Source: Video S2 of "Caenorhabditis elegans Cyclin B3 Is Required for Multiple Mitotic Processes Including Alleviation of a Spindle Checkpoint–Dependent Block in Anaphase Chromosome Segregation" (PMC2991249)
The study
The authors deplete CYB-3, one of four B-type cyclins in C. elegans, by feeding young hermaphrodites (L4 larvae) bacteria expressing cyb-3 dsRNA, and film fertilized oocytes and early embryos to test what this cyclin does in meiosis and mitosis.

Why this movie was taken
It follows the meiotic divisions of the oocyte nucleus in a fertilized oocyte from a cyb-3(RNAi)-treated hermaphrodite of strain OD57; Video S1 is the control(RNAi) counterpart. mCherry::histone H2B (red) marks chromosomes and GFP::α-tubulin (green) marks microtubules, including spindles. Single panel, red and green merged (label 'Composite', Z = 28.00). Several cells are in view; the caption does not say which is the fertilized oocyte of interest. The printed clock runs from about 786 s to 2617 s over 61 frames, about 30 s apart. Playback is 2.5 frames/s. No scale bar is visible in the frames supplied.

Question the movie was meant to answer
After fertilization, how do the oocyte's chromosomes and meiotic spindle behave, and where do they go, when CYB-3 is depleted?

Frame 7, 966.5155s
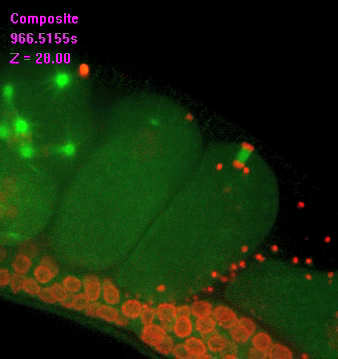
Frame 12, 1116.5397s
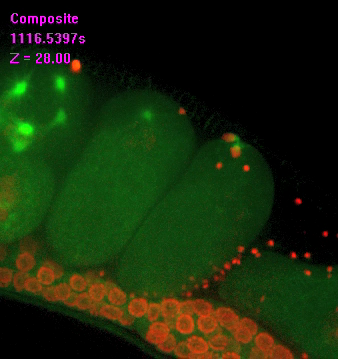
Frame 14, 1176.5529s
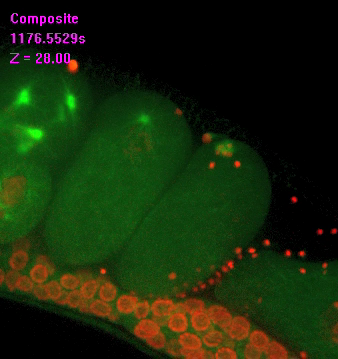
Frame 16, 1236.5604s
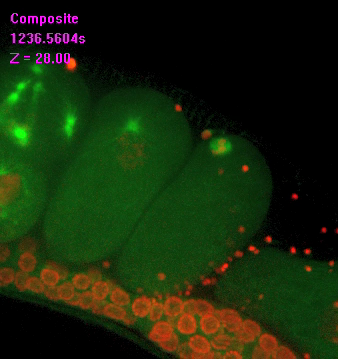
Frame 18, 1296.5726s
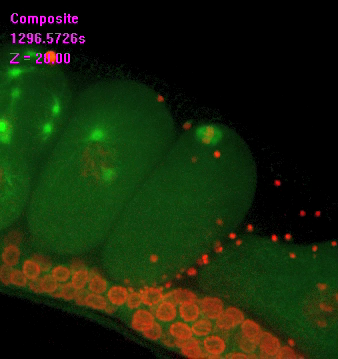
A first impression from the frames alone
The same oocyte separates homologs in meiosis I but shows no sister separation in meiosis II. Seen: two H2B sets part with tubulin between them by frames 6-7, and the outer set stays at the cortex. A second spindle aligns chromosomes by frame 18, yet no two sets are seen up to frame 49, and one two-lobed clump remains at frame 61. Known: both meiotic anaphases need APC/C and separase activity. Inference: the general anaphase machinery worked once in this cell, so the defect may concern sister chromatids or re-activation of separation after a first exit. The zygote's stalled mitosis also fails at sister separation. Residual CYB-3 being used up during meiosis I is a simpler alternative.

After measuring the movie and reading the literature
Egg completes first meiotic division, fails the second
In the one filmed worm egg depleted of cyclin B3, the first meiotic division separates chromosomes, but the second spindle lasts about 18 minutes and fades without a visible split, as the source paper itself reports.

Tests that would decide the cause, such as graded depletion, a REC-8 reporter or checkpoint loss during meiosis II, cannot be run on these movies. What follows concerns one depleted oocyte and one control.

After fertilization a worm oocyte divides its chromosomes twice, parting homologs and then sister chromatids. In the CYB-3-depleted oocyte the first division works. Two H2B plates part from frame 4 and the outer set becomes the first polar body. A second spindle assembles from frame 14 and aligns its chromosomes by frames 17-18. It then persists to about frame 49, some 1,080 s, shortens late, drifts from the cortex and fades. The control takes about 300 s from second spindle to second anaphase, while the step from first anaphase to second spindle takes about 300 s in both.

A test for two chromosome sets at any angle finds an empty gap in 7 of 7 frames of this oocyte's first anaphase and from frame 24 in the control's second. It finds none in 35 of 35 scorable frames of the depleted second spindle, nor in 6 of 6 late frames. Two limits remain. The chromatin is undetected in this plane in about frames 50-55, and total H2B signal falls before then, which focus drift could explain but which I cannot prove. The same test missed two frames of wide control anaphase I.

No other cyb-3 movie films meiosis. Three of three show one polar body in view, but so does a control, so this adds no support.

The source paper reports the result in its first Results section, citing this video. None of the five figures I opened shows the meiotic divisions. Only the timings here are additional, from one cell each.

Why the first division is spared is unknown. Unequal thresholds or help from other B cyclins is my preferred inference, at 0.45. Strong depletion on the blot and a first division on schedule count against simple partial depletion. A sister-specific role is less likely: removing the checkpoint protein MDF-1 restores mitotic anaphase without CYB-3, and fly or mouse oocytes lacking cyclin B3 can already stop in the first division. In flies, sister centromeres are often apart in stopped spindles, so lack of movement does not show that cohesion persists. Chromatin spread here stays in the control range.

The observation is real, already published, and does not by itself reveal a mechanism.

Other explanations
1. MII-specific or sister-specific need for CYB-3 (first reader's main inference), 0.25. For: MI is on schedule and mitosis also fails. Against: removing MDF-1 restores mitotic anaphase in cyb-3(RNAi) embryos (Figure 3C-D; cyb-3;mdf-1 n = 17, cyb-3;control n = 8), so mitotic sisters can separate without CYB-3 and cohesion release itself is not disabled there. Fly CycB3 eggs arrest in MI or MII and mouse knockouts in metaphase I, although worms may differ.
2. A spindle-checkpoint or dynein-dependent block acting in MII, 0.2. Supported only by analogy with mitosis; untested in MII. May combine with the best explanation.
3. Sisters come apart but do not move, 0.1. In fly CycB3 mutants 59% of MI-arrested and 63% of MII-arrested oocytes have separated sister centromeres. In S2 axial H2B spread rises from 2.1 px (frames 17-18) to about 3.3 px (frames 22-35), but S1 metaphase II is 2.7-3.6 px, so no evidence here. H2B cannot report cohesion.
4. Anaphase II hidden out of plane at about frames 50-55, 0.05. Against: the spindle was fading with one mass at frame 49, and one mass returned.
5. Photodamage, 0.02. Against: the control at the same interval completes MII and MI timing is equal.

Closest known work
PMC2991249 (opened; source, nearest): same movie and same observation. Left as new: only the timing (about 1,080 s against 300 s, one cell each) and the late spindle shortening, which are descriptive.
PMC5100870 (opened in passages): Drosophila CycB3 eggs arrest with one or two spindles; same family and anaphase defect, but MI also fails and sister centromeres are often separate.
PMC7660922 (opened in passages): fly CycB3 activates the APC/C; reviews mouse metaphase I arrest and worm CYB-3. Differs in species, does not address why worm MI is spared.
PMC3411242 (opened in passages): worm CYB-3 dosage and anaphase timing; my meiosis terms matched only a reference title.
PMC5827026 (search listing only): two-step REC-8 release in worm oocytes.
Reference 30 of the source, cited there for similar findings, was not opened.

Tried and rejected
(a) Hidden partial separation: H2B forms stacked bars in frames 21-35, but axial spread lies in the control metaphase II range and no two-set split is found. (b) First profile test was truncated after frame 38 and chose the wrong axis at S1 frames 23-25; replaced by the all-angle test, which itself misses S1 frames 8-9. (c) Polar body counts in S4, S6, S8: control S5 also shows one in plane. (d) Maternal and paternal nucleus areas in S4: depend on threshold and focus, so not used. (e) H2B mass against polar body 1 to look for lost chromatin: H2B sum falls from about 5,000 (frames 36-38) to about 2,000 (frame 46), while polar body 1 stays near 3,000-5,000. Taken alone that could mean half the chromatin was lost; focus drift and decondensation explain it equally, so it is undecided. (f) S6 bilobed maternal nucleus fits failed MII but is one embryo with no meiosis filmed.

